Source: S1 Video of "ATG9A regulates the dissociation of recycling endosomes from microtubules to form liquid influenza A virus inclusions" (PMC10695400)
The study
The authors use human lung epithelial A549 cells infected with influenza A virus to study viral inclusions, cytosolic sites where viral ribonucleoproteins (the segmented viral genome) and the host recycling endosome protein Rab11a are found together, and how these relate to the endoplasmic reticulum (ER) and other host machinery.

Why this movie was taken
It is the infected condition of a live-imaging pair; a separate movie shows mock-infected cells. The A549 line stably expresses low levels of wild-type GFP-Rab11a (green, used as a proxy for viral inclusions). Cells were transfected with an mCherry ER marker (magenta) and at the same time infected with PR8 virus (MOI 10), then imaged at 12 h postinfection on a Zeiss LSM 980 AiryScan2. Single panel, 87 frames, 2 s per frame; the printed clock (min:s) runs from 00:00 to 02:52. Scale bar 10 µm. A cyan box drawn in at least the last frame is an added annotation; its meaning is not stated in the caption.

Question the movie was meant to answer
How do the Rab11a-marked structures behave over time in infected cells, and how are they positioned relative to the ER?

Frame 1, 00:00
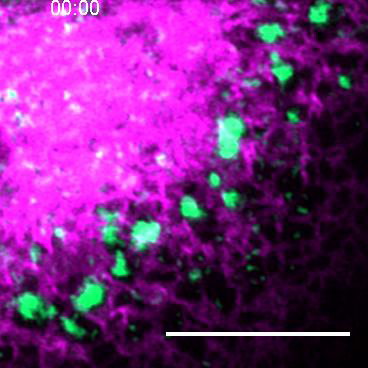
This is part of a lung epithelial cell 12 h into influenza A infection, when new viral genome segments are leaving the nucleus. From other work, Rab11a normally sits on small recycling endosomes that carry cargo along the cytoskeleton to the plasma membrane. Viral ribonucleoproteins (vRNPs) bind active Rab11a through their polymerase, and the carriers then gather into inclusions near the ER, where the eight segments are thought to meet before packaging. These inclusions have been described as liquid-like, so the movie can test whether they fuse, split and exchange material, and whether the ER holds or shapes them.

At this moment GFP-Rab11a is concentrated in compact bodies, many 1–2 µm across and far larger than a single transport vesicle, alongside dim sub-micrometre puncta toward the periphery. This fits established inclusions, although vRNPs are unlabelled and only the mock control can show that infection causes the clustering. The larger bodies line the border where dense ER, probably perinuclear, thins into a peripheral network of tubules, and ER strands run beside several of them. Some are lobed, paired or drawn to a point, which could mean fusion, fission or tethering; one frame cannot say which. Pale overlap may be ER contact or ER lying above or below.

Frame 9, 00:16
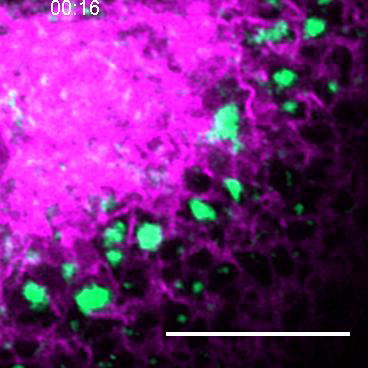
The Rab11a bodies are merging, deforming and recovering within seconds while staying along the ER border, which favours loosely held, liquid-like clusters over rigid aggregates. In the thinner ER at one end of the border, a large inclusion and a smaller elongated one on its peripheral side join by 00:02; the combined body is about 3 µm long at first, then shortens to about 2 µm by 00:16. Midway along, two small bodies touch at 00:02 and are one round body by 00:08, with their Rab11a signal conserved, so this is a true merger rather than an overlap in depth. The two-lobed body at the dense ER edge also becomes a single mass by 00:08, but is drawn out to points again by 00:16. Merging then rounding fits cohesion among vRNP-bearing vesicles.

Cohesion is not constant: one inclusion frays into a ragged cluster around 00:08 and tightens again by 00:16, while another, farther along the border, loosens into patches by the end. The material may be pulled apart by motors or by the ER, or part of it may be leaving focus. ER tubules remodel just as fast: one curls around a small Rab11a punctum at 00:06–00:10, then the loop is lost, so any caging there is brief.

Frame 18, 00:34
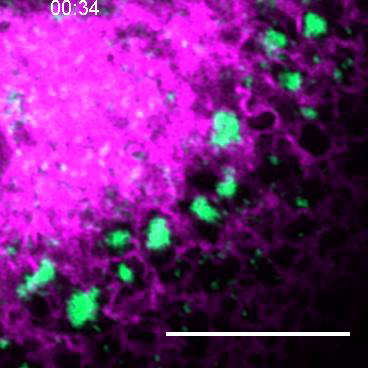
The inclusions keep switching between loose and compact states without leaving the ER border, which suggests vesicle clusters whose cohesion competes with local pulling. The cluster that had broken into patches by 00:16 is compact by 00:28, frays at 00:32 and partly regathers by 00:34, so its loosening was not dispersal. Beside the thinning ER, one inclusion becomes ragged at 00:28, then forms a two-lobed rod by 00:32 as a neighbouring small patch disappears; they have probably joined, though focal drift could hide the patch.

Separation also occurs: two touching bodies part by 00:20, and by 00:34 an ER strand runs between them. The ER may hold them apart or simply fill the gap. Another close pair stays unmerged, so proximity alone does not ensure fusion. The largest nearby inclusion, initially elongated along an ER tubule, rounds by 00:32 and then extends in another direction. A tubule also curls around a space without detectable Rab11a, so ER loops need not reflect inclusion caging.

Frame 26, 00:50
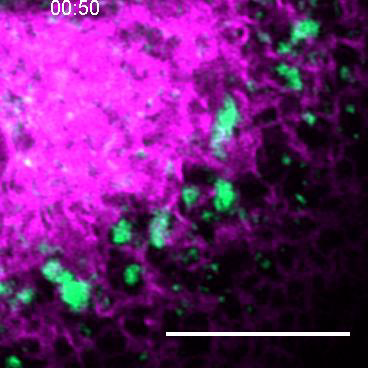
The inclusions now exchange material as well as merge, as expected if they are loose clusters of Rab11a vesicles without a sealed boundary. Midway along the ER border, two neighbouring bodies touch at 00:36–00:40, blur into one ragged mass by 00:44, then separate by 00:48 into one large and one small body. The member that had been smaller now holds about three quarters of the pair's Rab11a signal, up from under half, so material passed between them. In the thinner ER at one end of the border, the rod has left a patch behind, and its main part becomes linked to the large inclusion by a narrow bridge by 00:48, which has not yet rounded up.

Other clusters are losing cohesion. One compact body frays at 00:40 as small puncta appear beside it, and it stays dimmer at 00:50, consistent with shedding or partial loss of focus. The inclusion against the dense ER stretches to over 3 µm along that edge, perhaps drawn by moving ER or motors. A small inclusion stays mostly compact in an ER-poor pocket bordered by tubules, so confinement there may be looser than direct wrapping.

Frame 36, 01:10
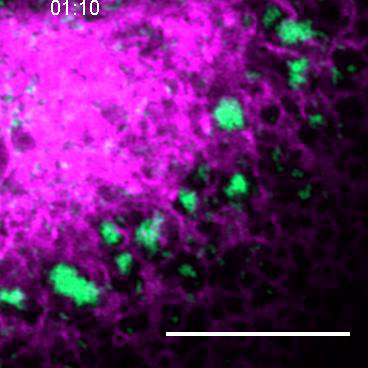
The bridged inclusions in the thinner ER complete their merger, showing that a narrow neck can widen into a single body within seconds. The linked pair draws into a teardrop by 00:54 and a compact mass by 01:00–01:06, but stretches again to about 3 µm by 01:10. The inclusion against the dense ER relaxes from its stretched state to a rounded body under 2 µm wide by 01:10, so that elongation was reversible. At the far end of the border a second pair touches, parts briefly at 00:54, joins at 00:56 and is one body by 01:02, with its Rab11a signal conserved. These changes fit cohesion working against intermittent pulling, probably by motors or moving ER.

Midway along the border, material passes back. The larger body frays, throws out an arm at 00:56, regathers, then releases a fragment toward its smaller neighbour at 01:04–01:06. The fragment loosens against that neighbour at 01:08, and by 01:10 it has gone and the neighbour carries about twice its earlier signal, so it was captured. An ER ring beside the border again encloses no obvious Rab11a, further weakening loops alone as evidence of caging.

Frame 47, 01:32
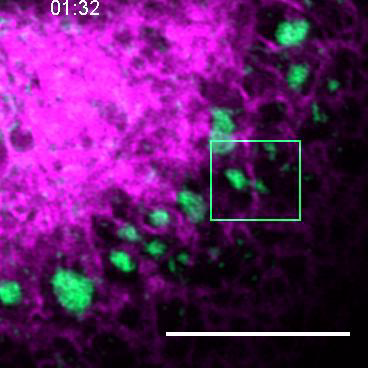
The inclusions are now dividing as well as fusing, and one division happens at an ER strand. In the boxed area, a compact Rab11a body at 01:20 is drawn out by 01:28, as an ER tubule from the dense side comes to lie across it. By 01:32 it is a larger and a smaller body on either side of that tubule, with only a faint thread between them. The ER may be helping to pinch or pull the cluster apart; in other work ER tubules mark where P-bodies, which also lack a membrane, divide [PMC10088059]. Motors pulling vesicles past the tubule would look similar.

Farther along the border, two neighbours join into a rod at 01:12–01:14 and part by 01:16, with Rab11a shifted toward the more peripheral one. The ragged body breaks into two patches by 01:18–01:20 and ends among several small inclusions, one cupped by a curved ER tubule. Its neighbour toward the dense ER is larger by 01:32, after apparently taking in a nearby punctum.

Cohesion still wins elsewhere: the largest inclusion, which had been stretched, rounds to just over 2 µm by 01:20, and a close pair in the outer ER network fuses by 01:18–01:20. The inclusion against the dense ER, in contrast, stretches again by 01:28.

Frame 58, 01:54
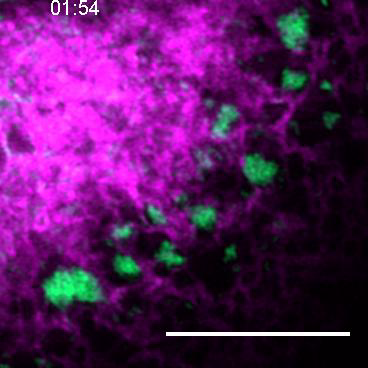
Fusion now dominates, and the boxed fragments are joined by new material as they come back together. The two pieces separate fully on either side of the ER strand by 01:34 and are still distinct at 01:46. They join into a ragged mass by 01:50, when the strand is no longer seen between them, and round into a body nearly 2 µm across by 01:54. That body carries nearly twice the Rab11a signal of the two pieces. Over the same seconds the inclusion against the dense ER splits into two lobes, sends strands and patches toward the mass at 01:44–01:50, and loses about half its signal. It therefore probably donated much of the gain, so this is more than a reversed division.

The largest inclusion draws out a side lobe from its own mass at 01:34–01:40. A neighbour then moves in, joins through a narrow neck at 01:44, and is absorbed by 01:50, leaving one body about 3 µm long. The neck widens within seconds, as expected of cohesive, vesicle-rich material.

Farther along the border, a dim cluster scatters into puncta at 01:44 and regathers by 01:50, again arguing against permanent dispersal.

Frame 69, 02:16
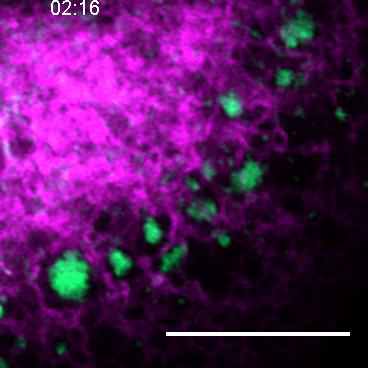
Fusion is still building larger inclusions, and the biggest one relaxes toward a sphere, but not steadily. The body formed by the earlier merger stays about 3 µm long until 02:06, ragged at its ends, then rounds within about six seconds and is nearly circular by 02:12–02:14, at about 2.3 µm. A long hold followed by quick rounding suggests that something was keeping it stretched, perhaps motors or tethering to moving ER, rather than that the vesicles rearrange slowly. ER strands skirt it across a thin unlabelled gap, so any ER contact there is probably local.

Nearer the dense ER, two small inclusions draw together, touch at 02:08 and form a single round body by 02:12, with their signal conserved and an ER tubule curving past their peripheral side. The ER could be guiding such encounters, but the tubule may simply border the space. Contact does not always end in fusion: farther along, a small punctum and a larger body join at 02:00, stay in contact as two similar lobes at 02:04 and part by 02:06. The small one has roughly tripled its signal and the larger has lost about half, so they exchanged material; the larger ends dim and patchy. A nearby rod bends but never rounds, suggesting continued pulling or tethering.

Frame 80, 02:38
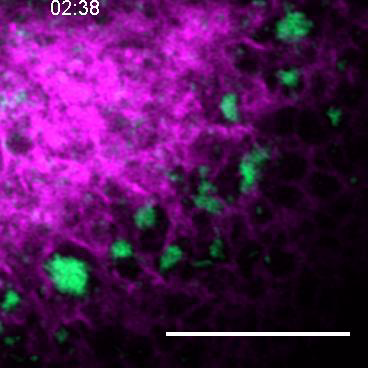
The inclusions now mostly change shape, and the ER looks more like a loose boundary than a tight wrapping. The largest inclusion stays a single body about 2.2 µm across but becomes angular, with a blunt point by 02:26–02:30. An ER tubule arcs around one flank at 02:20–02:24, and later strands skirt its dense-ER side, all across an unlabelled gap. Two smaller neighbours end against the edges of ER-bordered pockets, leaving space on the far side. The ER could tether them there, but whether the pockets hold another organelle is unknown.

The large boxed inclusion lengthens at 02:20–02:22, probably taking in a neighbouring patch, and at 02:24–02:26 becomes two lobes with ER signal in the cleft between them. It does not divide: it closes up, swings to a new orientation and ends about 2.6 µm long. ER at a cleft is therefore not enough to split a cluster.

Cohesion and pulling still compete along the border. The farthest large inclusion draws out at 02:24 and is compact again by 02:28. The boxed inclusion's dimmer neighbour frays at 02:28 and only partly regathers. The rod that had not rounded shortens to an oval by 02:38, so its stretching was not permanent.

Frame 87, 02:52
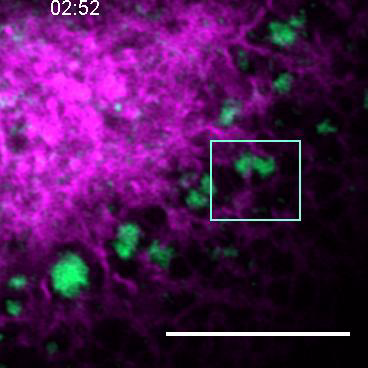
The inclusions end the movie still fusing and relaxing beside the ER, with one poised between dividing and closing up. The two neighbours at the pocket edges are separate at 02:44, share a narrow neck by 02:48 and form one body about 2 µm long by 02:52, with their combined signal unchanged. Any ER tethering there was therefore loose enough to let them meet. The largest inclusion elongates by 02:44, then regains a nearly round form by 02:52 with ER strands still across an unlabelled gap, so cohesion again outlasts the pull.

In the box, the elongated inclusion spreads by 02:44, becomes two lobes by 02:46 and is still two lobes joined at a waist at 02:52, with faint ER signal at the waist at 02:50–02:52. ER-assisted fission may be starting, but the lobes have stayed linked for several seconds. The same inclusion closed up from a similar state at 02:24–02:26, and the earlier split here was followed by rejoining. The farthest inclusion loosens at 02:48 and ends smaller, with a side fragment near a branching tubule.

Overall, the ER borders a dynamic, liquid-like vesicle population; whether it drives fission remains unproven.

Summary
In this infected lung epithelial cell, GFP-Rab11a marks inclusions that appear to be cohesive but pliable clusters of vesicles, which in other work carry viral genome segments. They line the border between dense ER and its peripheral tubules throughout. Neighbours fuse and reshape within seconds: two small bodies joined at 00:02 and were round by 00:08, and the inclusion that became the largest merged through narrow necks at 00:48–01:06 and 01:44–01:50, becoming nearly round by 02:12. Cohesion competes with pulling, probably by motors or moving ER; in other work, depolymerising microtubules greatly reduced both fusion and fission [PMC6456594]. Clusters fray and regather (00:16–00:34), pass material between them (00:36–01:10, 02:00–02:06), and divide. In the boxed area a body split across an ER strand by 01:32; by 01:54 the fragments had rejoined, probably with material from the inclusion against the dense ER. At 02:52 two lobes there share a waist, while another pair has just fused. Over nearly three minutes, the population repeatedly fused and separated without dispersing.

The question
The movie answers most of it. Rab11a bodies clearly deform, fuse and round up (00:48–01:06, 01:44–02:12), and some separate (00:20, 01:32), as expected of liquid-like inclusions. Signal is conserved in several fusions and shifts between partners after contact, so overlap in depth does not explain them. Their position is clear too: they stay along the ER border, with tubules beside, between or curving around them (00:34, 01:32, 02:52). Most are bordered rather than tightly wrapped, and some ER loops contain no visible Rab11a. An ER strand lies at one split (01:32) and ER signal marks two clefts that did not part (02:24, 02:52), so the movie does not show that ER causes fission. In the paired mock-infected movie Rab11a is mostly small puncta and short tubules without comparable rows of large compact bodies, which supports dependence on infection, though each condition is one cell. Without labelled vRNPs or full depth, identity and true contact remain open. Both fluorescent signals fade steadily, so late dimming need not mean lost material.

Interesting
1. From 02:12 the largest inclusion sits within a gap a few tenths of a micrometre wide with little ER signal (02:16, 02:24, 02:52); earlier, as at 00:58, the gap is weak or absent. Its outer vesicles may exclude ER, or an unlabelled organelle may lie between. The late gap is clear; its cause is uncertain, and image compression could exaggerate its inner edge. Correlative electron tomography would show membranes and contact sites.

2. After its second merger the largest inclusion stayed about 3 µm long until 02:06, then rounded in about six seconds, close to the four seconds a small pair needed (02:08–02:12). Slow flow in a large body would give gradual rounding; a hold followed by quick release suggests an opposing pull that let go. I am moderately confident, from one case. Fast 3D movies with and without microtubule depolymerisation would separate these.

3. Two-part inclusions with ER signal between the lobes appear three times in the boxed area (01:32, 02:24, 02:52). The first separated and later rejoined, the second closed up, and the third was unresolved. ER tubules mark division sites of P-bodies in other work [PMC10088059], so they may do so here, or they may simply fill gaps. Confidence is low with three cases. Testing would need 3D imaging of ER, microtubules and vRNPs, split rates compared with randomised ER positions, and acute disruption of ER–endosome contacts.

